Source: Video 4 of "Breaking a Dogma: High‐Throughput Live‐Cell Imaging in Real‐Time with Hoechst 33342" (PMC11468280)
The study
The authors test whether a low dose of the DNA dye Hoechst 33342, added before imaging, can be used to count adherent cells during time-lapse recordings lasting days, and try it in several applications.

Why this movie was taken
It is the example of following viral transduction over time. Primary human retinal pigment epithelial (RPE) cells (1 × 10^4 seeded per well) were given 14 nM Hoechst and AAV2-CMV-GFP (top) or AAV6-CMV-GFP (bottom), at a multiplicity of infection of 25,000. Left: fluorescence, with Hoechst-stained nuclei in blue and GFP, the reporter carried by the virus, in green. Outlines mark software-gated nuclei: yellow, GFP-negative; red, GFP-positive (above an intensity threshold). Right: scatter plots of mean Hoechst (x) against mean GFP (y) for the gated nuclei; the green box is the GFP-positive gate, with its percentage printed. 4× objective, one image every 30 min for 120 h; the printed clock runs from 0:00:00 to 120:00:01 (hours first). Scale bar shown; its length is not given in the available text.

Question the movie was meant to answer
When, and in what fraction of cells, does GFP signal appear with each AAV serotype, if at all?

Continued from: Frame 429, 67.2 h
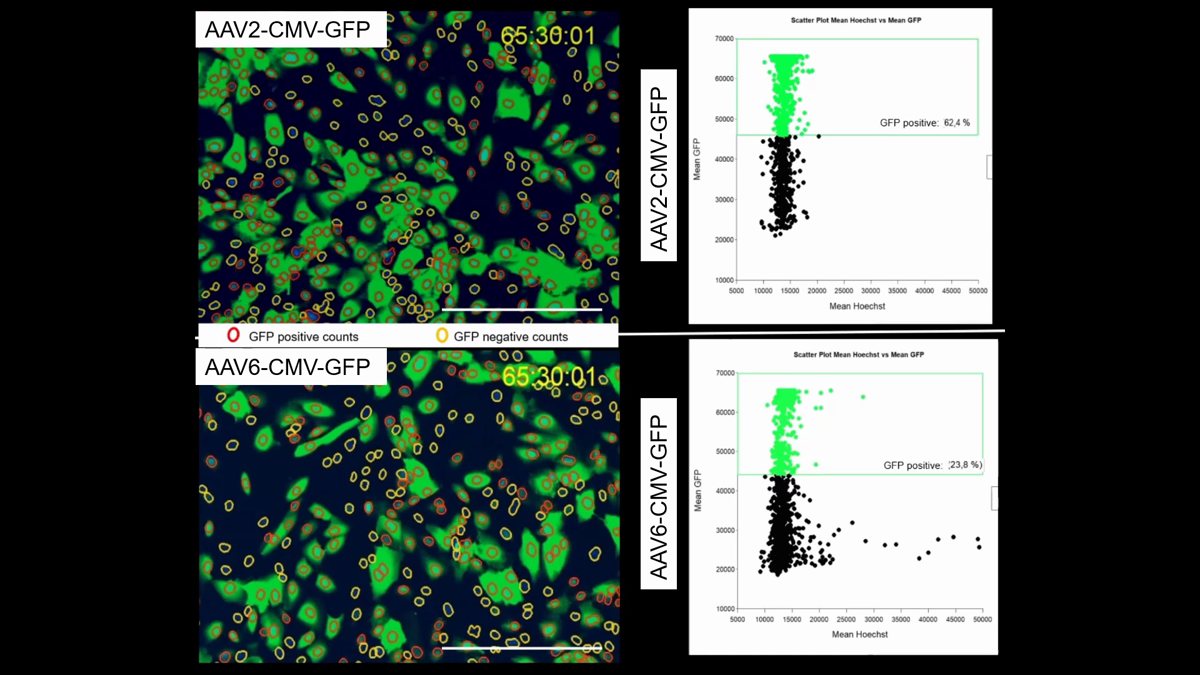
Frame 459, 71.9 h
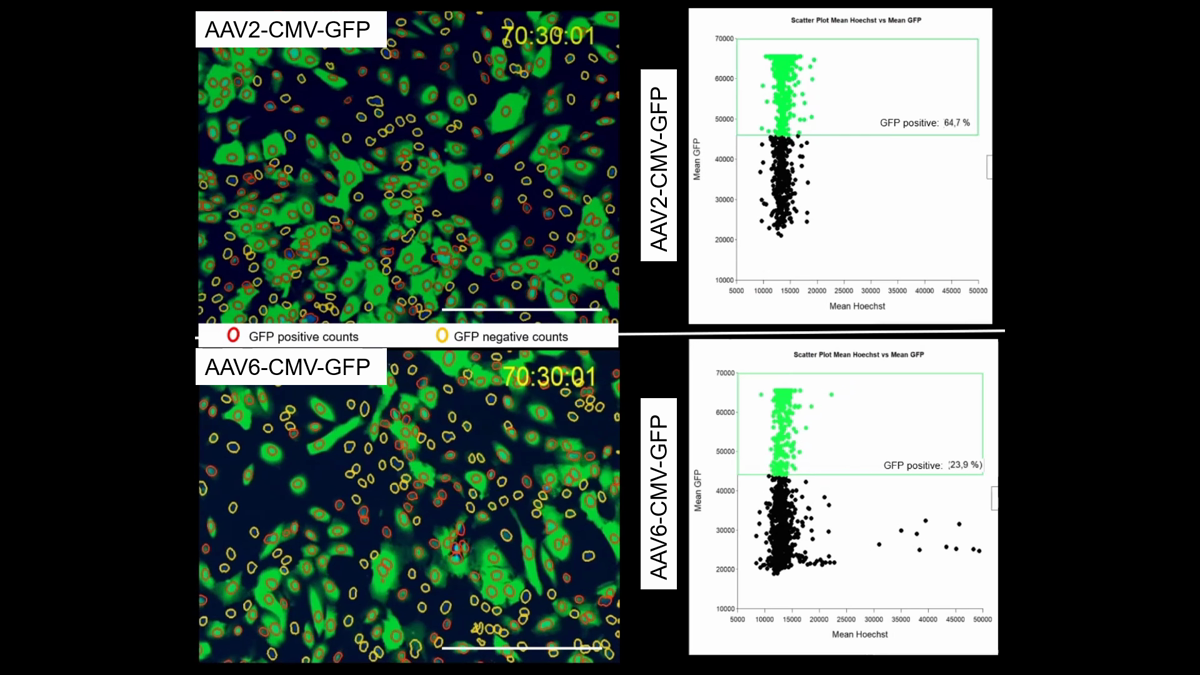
AAV2-treated RPE cells are still converting slowly to GFP expression, while AAV6 cells hold their level. In the plots, AAV2 rises at every reading, from 62.4% at 65.5 h by the printed clock to 64.7% at 70.5 h, so the earlier dip was probably noise. Measured from the 63.1% reached before that dip, only about 0.6% of AAV2 negatives cross per hour, roughly half the previous pace. AAV6 wavers between 23.1% and 24.0%, ending at 23.9%, which shows no clear net gain. The imaged fields show the same pattern: about 67% positive with AAV2, against 56–60% with AAV6 and no trend.

In the plots, AAV6's low-GFP population stays dense near baseline, whereas the AAV2 negatives are more spread towards the gate and their lower edge has lifted. This suggests that AAV2 retains more slow accumulators and that many AAV6 cells lack effectively expressed genomes, although dilution by division could contribute.

Strong expressers keep remodelling: one broad, many-cornered AAV2 cell narrows into an elongated body with a tail over about three hours, consistent with migration.

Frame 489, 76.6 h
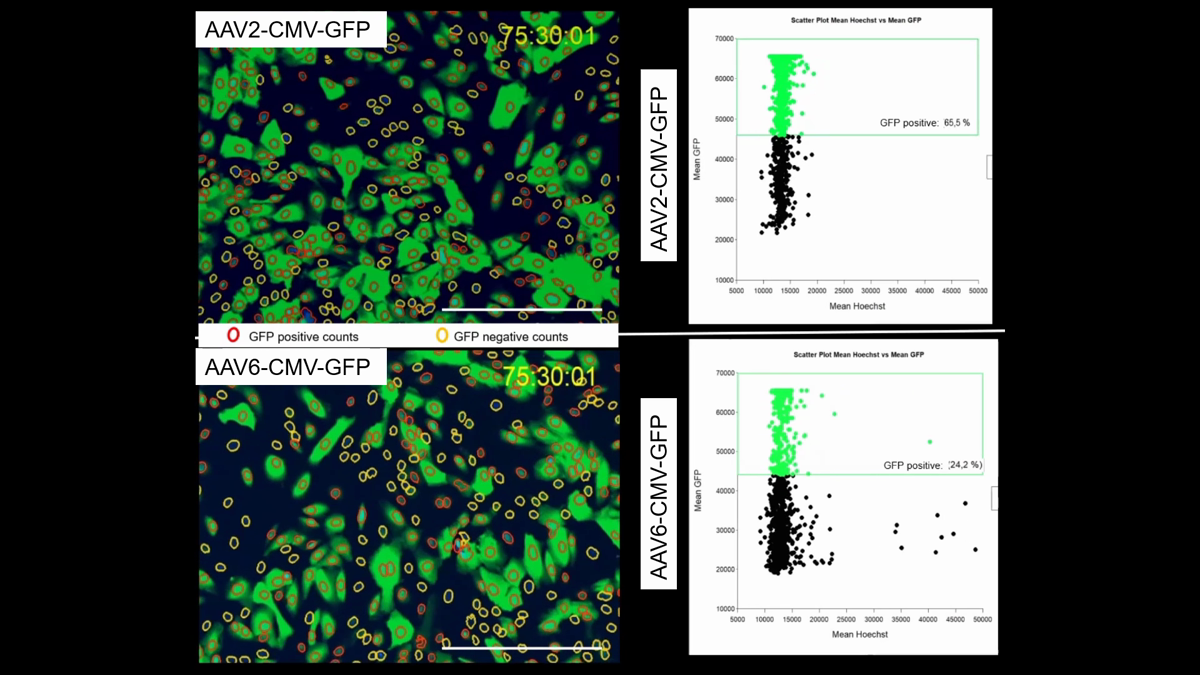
Both RPE cultures now show little net conversion to GFP expression. In the plots, AAV2 rises from 64.7% at 70.5 h by the printed clock to 66.2% at 72 h, then settles at 65.4–65.5% by 74–75.5 h, so the overall gain is barely above its fluctuations. AAV6 stays between 23.6% and 24.2%. The imaged AAV2 field still edges up, to 183 of 263 nuclei positive (70%), while the AAV6 field stays at about 56%, more than twice its plotted value. AAV2 is therefore probably nearing a plateau, although cells at the detector ceiling could still be gaining GFP, and negatives in both cultures still span baseline to gate.

In AAV6, one or two very Hoechst-bright objects appear above the GFP gate in some plots and are absent in others. High-Hoechst objects are thus not always GFP-low: brief chromatin condensation in an expressing cell, during division or death, could explain them, as could overlap.

Expressers remain motile: one AAV2 cell stretches a process towards its neighbours, then becomes a long spindle within about five hours.

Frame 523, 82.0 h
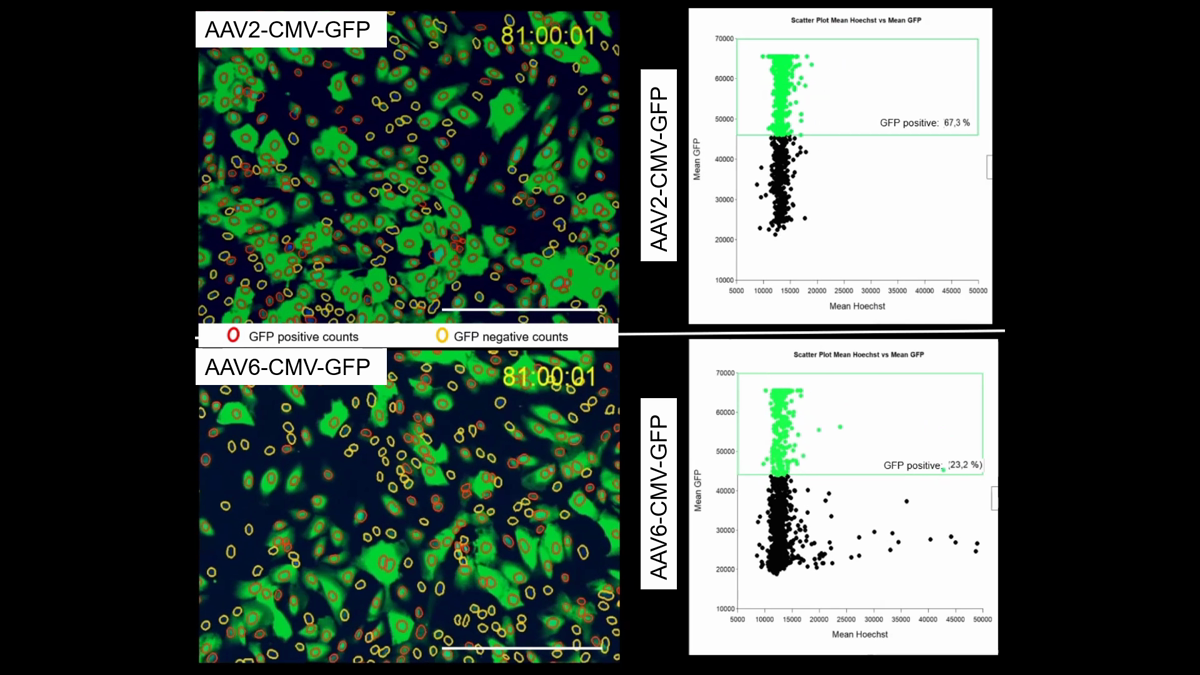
AAV2-treated RPE cells are still slowly converting to visible GFP expression, whereas AAV6 cells show no net gain. In the plots, AAV2 rises from 65.5% at 75.5 h by the printed clock to 67.4% at 77.5 h, then holds at 67.1–67.5% through 81 h, above its previous range. AAV6 wavers between 23.2% and 24.2%, so its final dip does not show loss of expression. The imaged fields agree: AAV2 stands at 71–72% positive and AAV6 at 56–59%, without direction. Late crossings by slow accumulators could explain AAV2's rise, while the AAV6 plot keeps a dense low-GFP population.

In AAV6, a very Hoechst-bright, GFP-positive point recurs in every plot and ends just above the gate. If it is one object, more than five hours of brightness argues against ordinary mitosis, and favours a dying cell or overlap.

GFP also reveals that one AAV6 cell body holds two adjoining nuclei. The same body can be followed back to about 40 h, when it already had one large, irregular Hoechst-bright outline, which was clearly notched by about 48 h and resolved as two nuclei by about 56 h. This is consistent with a binucleate RPE cell, though tightly apposed cells remain possible. Another expresser retracts from a long spindle into a compact, many-pointed shape.

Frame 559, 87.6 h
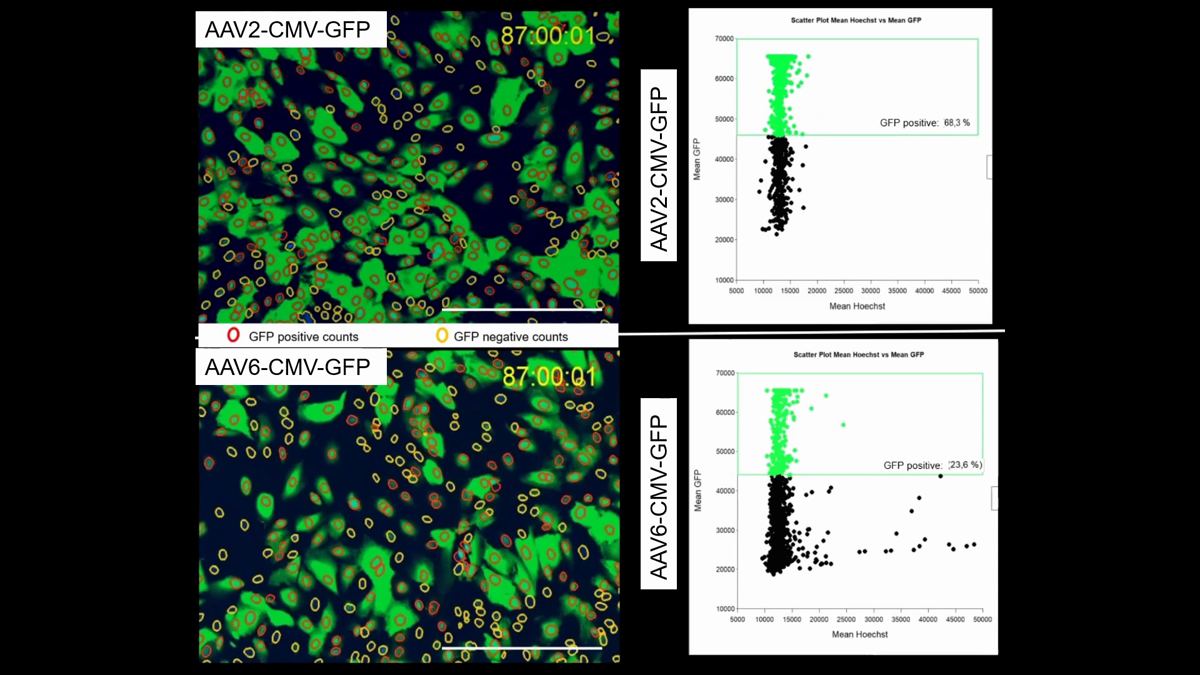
AAV2-treated RPE cells are still edging upward in GFP expression, while AAV6 cells remain on their plateau. In the plots, AAV2 goes from 67.0–67.3% at 81–82 h by the printed clock to 68.1–68.6% at 85–87 h, with only about 0.5% of its negatives crossing per hour. AAV6 peaks at 24.1% and returns to 23.6%, within its earlier wavering. The imaged fields stand at about 73% with AAV2 and 55–58% with AAV6. AAV6 nuclei rise from about 216 to 236 over this interval, with positives near 130, so divisions may be adding nuclei about as fast as cells convert. In AAV2, late accumulation probably still slightly outpaces dilution or division of negatives.

The very Hoechst-bright AAV6 point now drops to or below the gate. In the displayed field, a persistent Hoechst-bright clump with irregular outlines abuts GFP-filled cells, so overlap with neighbours' GFP, perhaps around dying cells, is plausible, though I cannot match it to that point.

The two-nucleus AAV6 cell keeps its nuclei paired as its body lengthens, strengthening the binucleate reading. Another AAV6 expresser changes from many-pointed to a tailed crescent within three hours, so cells remain motile.

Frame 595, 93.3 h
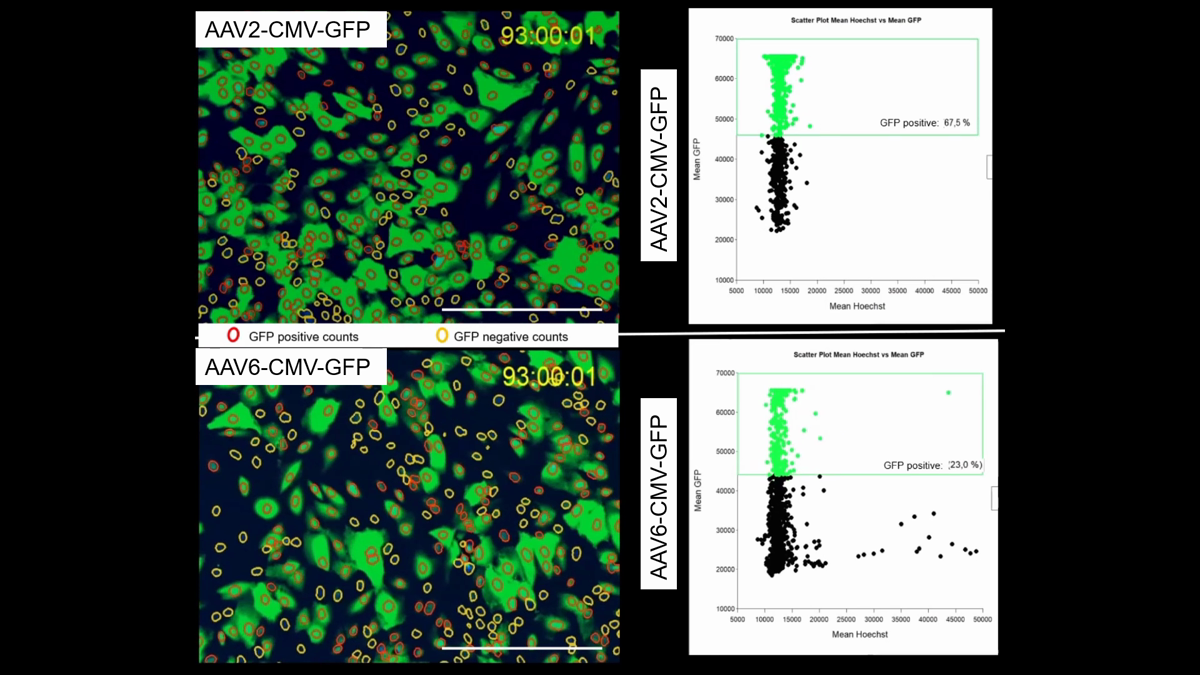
Neither RPE culture is clearly gaining GFP-positive cells any longer. In the plots, AAV2 drifts from 68.3–68.4% at 87–88 h by the printed clock to 67.5% at 93 h, and AAV6 from 23.6–23.9% to 22.7–23.0%. The imaged AAV2 field stays at 72–73% positive and the AAV6 field at about 57%, so neither slide is established as loss of expression. Late crossings probably no longer outpace GFP dilution or division of negatives, and the slow AAV2 rise has stalled. AAV2 cells still crowd the detector ceiling, where gains or losses would be hidden.

In the AAV6 Hoechst-bright clump, outlines switch between positive and negative within an hour or so, faster than stable GFP would normally turn over. This favours shifting overlap with neighbouring GFP-filled cells over real changes in expression. An isolated Hoechst-bright positive point at 93 h could have the same origin.

The tailed AAV6 expresser retracts into a broad oval over about three hours, while the probable binucleate cell keeps its paired nuclei.

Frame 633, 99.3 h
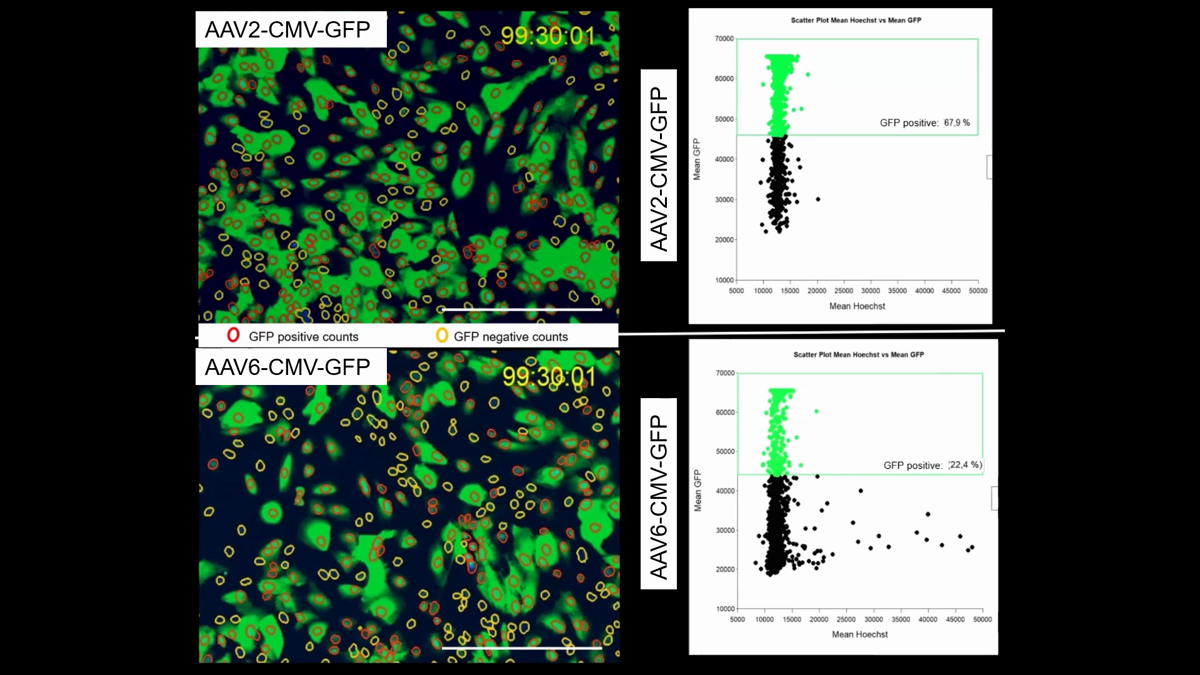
AAV2-treated RPE cells are holding a plateau, while AAV6 cells may be starting a slow net fall in their GFP-positive fraction. In the plots, AAV2 wavers between 67.0% and 68.0% without direction. AAV6 holds at 23.5% from 94 to 96 h by the printed clock, then slips at each reading to 22.4% at 99.5 h, below its range since about 68 h. The imaged fields agree: AAV2 stays at 73–75%, while AAV6 goes from about 57% to 54%. Over this interval the imaged AAV6 negatives increase from about 101 to 111 while positives stay near 130. That pattern fits addition of negative nuclei, by division or arrival of untransduced cells, better than loss of expressers, although crossings in both directions could hide behind the totals.

The Hoechst-bright positive AAV6 point seen at 93 h is absent by 94 h, supporting brief overlap or condensation.

The probable binucleate AAV6 cell extends a process that narrows to a stalk reaching a neighbouring expresser, then broadens by 99.5 h. Its nuclei are sometimes outlined as one, so such cells can be miscounted.

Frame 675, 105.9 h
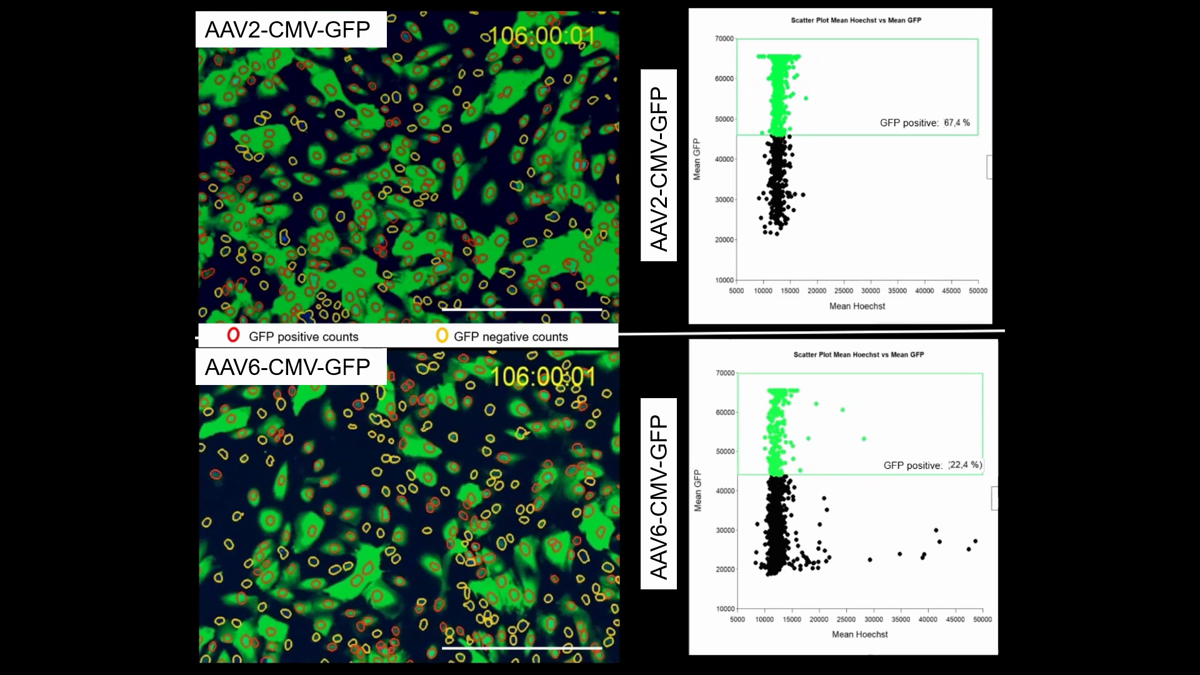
AAV2-treated RPE cells hold their GFP-positive fraction, while the imaged AAV6 cells continue a slow decline that their plot does not yet show. In the plots, AAV2 wavers between 67.4% and 68.6% and ends at 67.4%. AAV6 stays at 22.3–22.4% to 101.5 h by the printed clock, rises to 22.9%, dips to 21.9% at 105 h and returns to 22.4%. In the displayed AAV6 field, however, positives go from about 54% at 99.5 h to 50% at 102.5–105.5 h, with some ten fewer positive nuclei and several more negative ones. Positive cells must therefore also be dropping below the gate or leaving, as well as negatives being added. GFP dilution in dividing expressers could cause this; death or promoter silencing are alternatives. The imaged AAV2 field stays at 73–74%.

In AAV6, Hoechst-bright positive points reappear at 102.5 h and again at 105–106 h, while the Hoechst-bright clump among GFP-filled cells becomes less conspicuous. Those points cannot be matched to the clump, but their coming and going still fits overlap or brief condensation.

The probable binucleate AAV6 cell retracts its upright process and becomes a diagonal body with a tapering tail, its two nuclei still paired, so it goes on remodelling despite strong expression.

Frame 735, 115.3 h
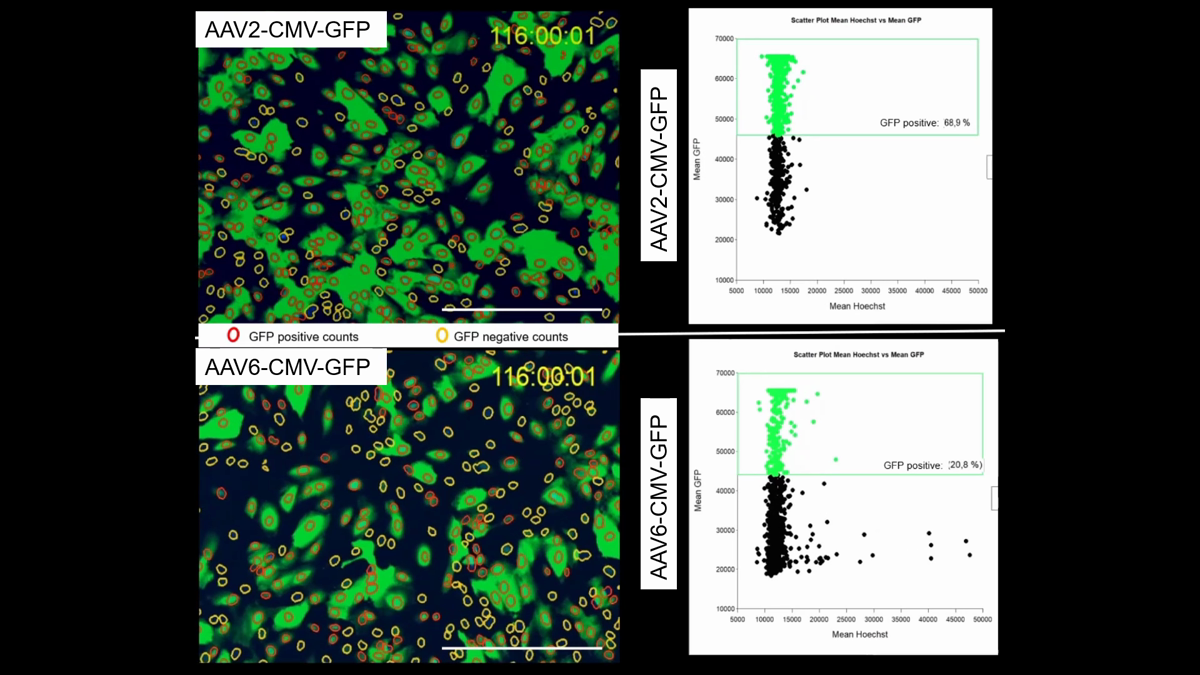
AAV6-treated RPE cells are slowly losing net GFP-positive fraction, while AAV2-treated cells show no clear gain. By the printed clock, the AAV6 plot slips from 22.4% to 21.7% by 109.5 h, recovers briefly, then falls to 20.8%, its lowest since about 55 h; the displayed AAV6 field falls in parallel, from about 50% to 48%. The AAV2 plot dips to 66.9% at 107.5 h and reaches 68.9% at 112 h, then stops changing point for point. It had run several hours ahead of the clock, so this final plot represents cells at about 116.5–120 h, not a plateau reached at 112 h. The AAV2 field meanwhile reads about 71%, slightly below its earlier 73–75%.

From about 24% near 85 h, the AAV6 decline needs only about a one-fifth rise in negatives relative to positives. In the displayed field, negatives rise from about 95 to 125 nuclei since then, while positives fall from about 127 to 115. Division or arrival of untransduced cells could supply most of that; dilution of genomes and GFP in dividing expressers, selective death or promoter silencing could supply the rest.

The probable binucleate AAV6 cell sends out a branched process by 111 h, so strong expressers still remodel.

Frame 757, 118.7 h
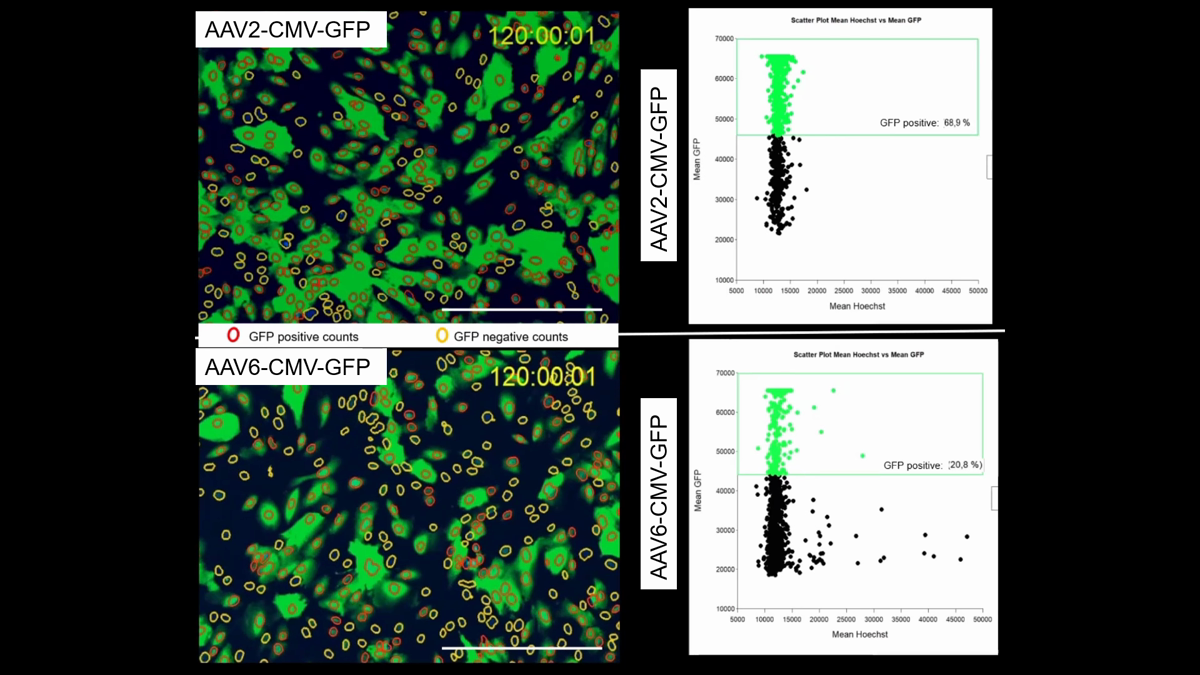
The RPE cultures end the recording with AAV6's slow net loss of GFP-positive cells levelling off in its plot: by the printed clock the fraction wavers between 20.6% and 21.2% from 116 to 120 h and ends at 20.8%. The displayed AAV6 field is noisier, at 45–51% positive. New crossings and losses, or dilution by division, may be near balance again. The dense low-GFP population remains in the plot, so most AAV6-treated cells still lack strong expression, even though about half of those displayed have it.

The AAV2 plot reads 68.9% throughout because it finished its series early, at 112 h on the clock. Its value still belongs to about 116.5–120 h and is supported by the moving field, where 187 of 262 nuclei (71%) are positive at the end. AAV2 therefore stays about threefold above AAV6 in the plots, but only about 1.5-fold above it in the displayed fields.

The probable binucleate AAV6 cell withdraws its upper process and becomes a compact, many-pointed body. Its nuclei now share one notched outline and count as one, so it stays mobile after days of strong expression.

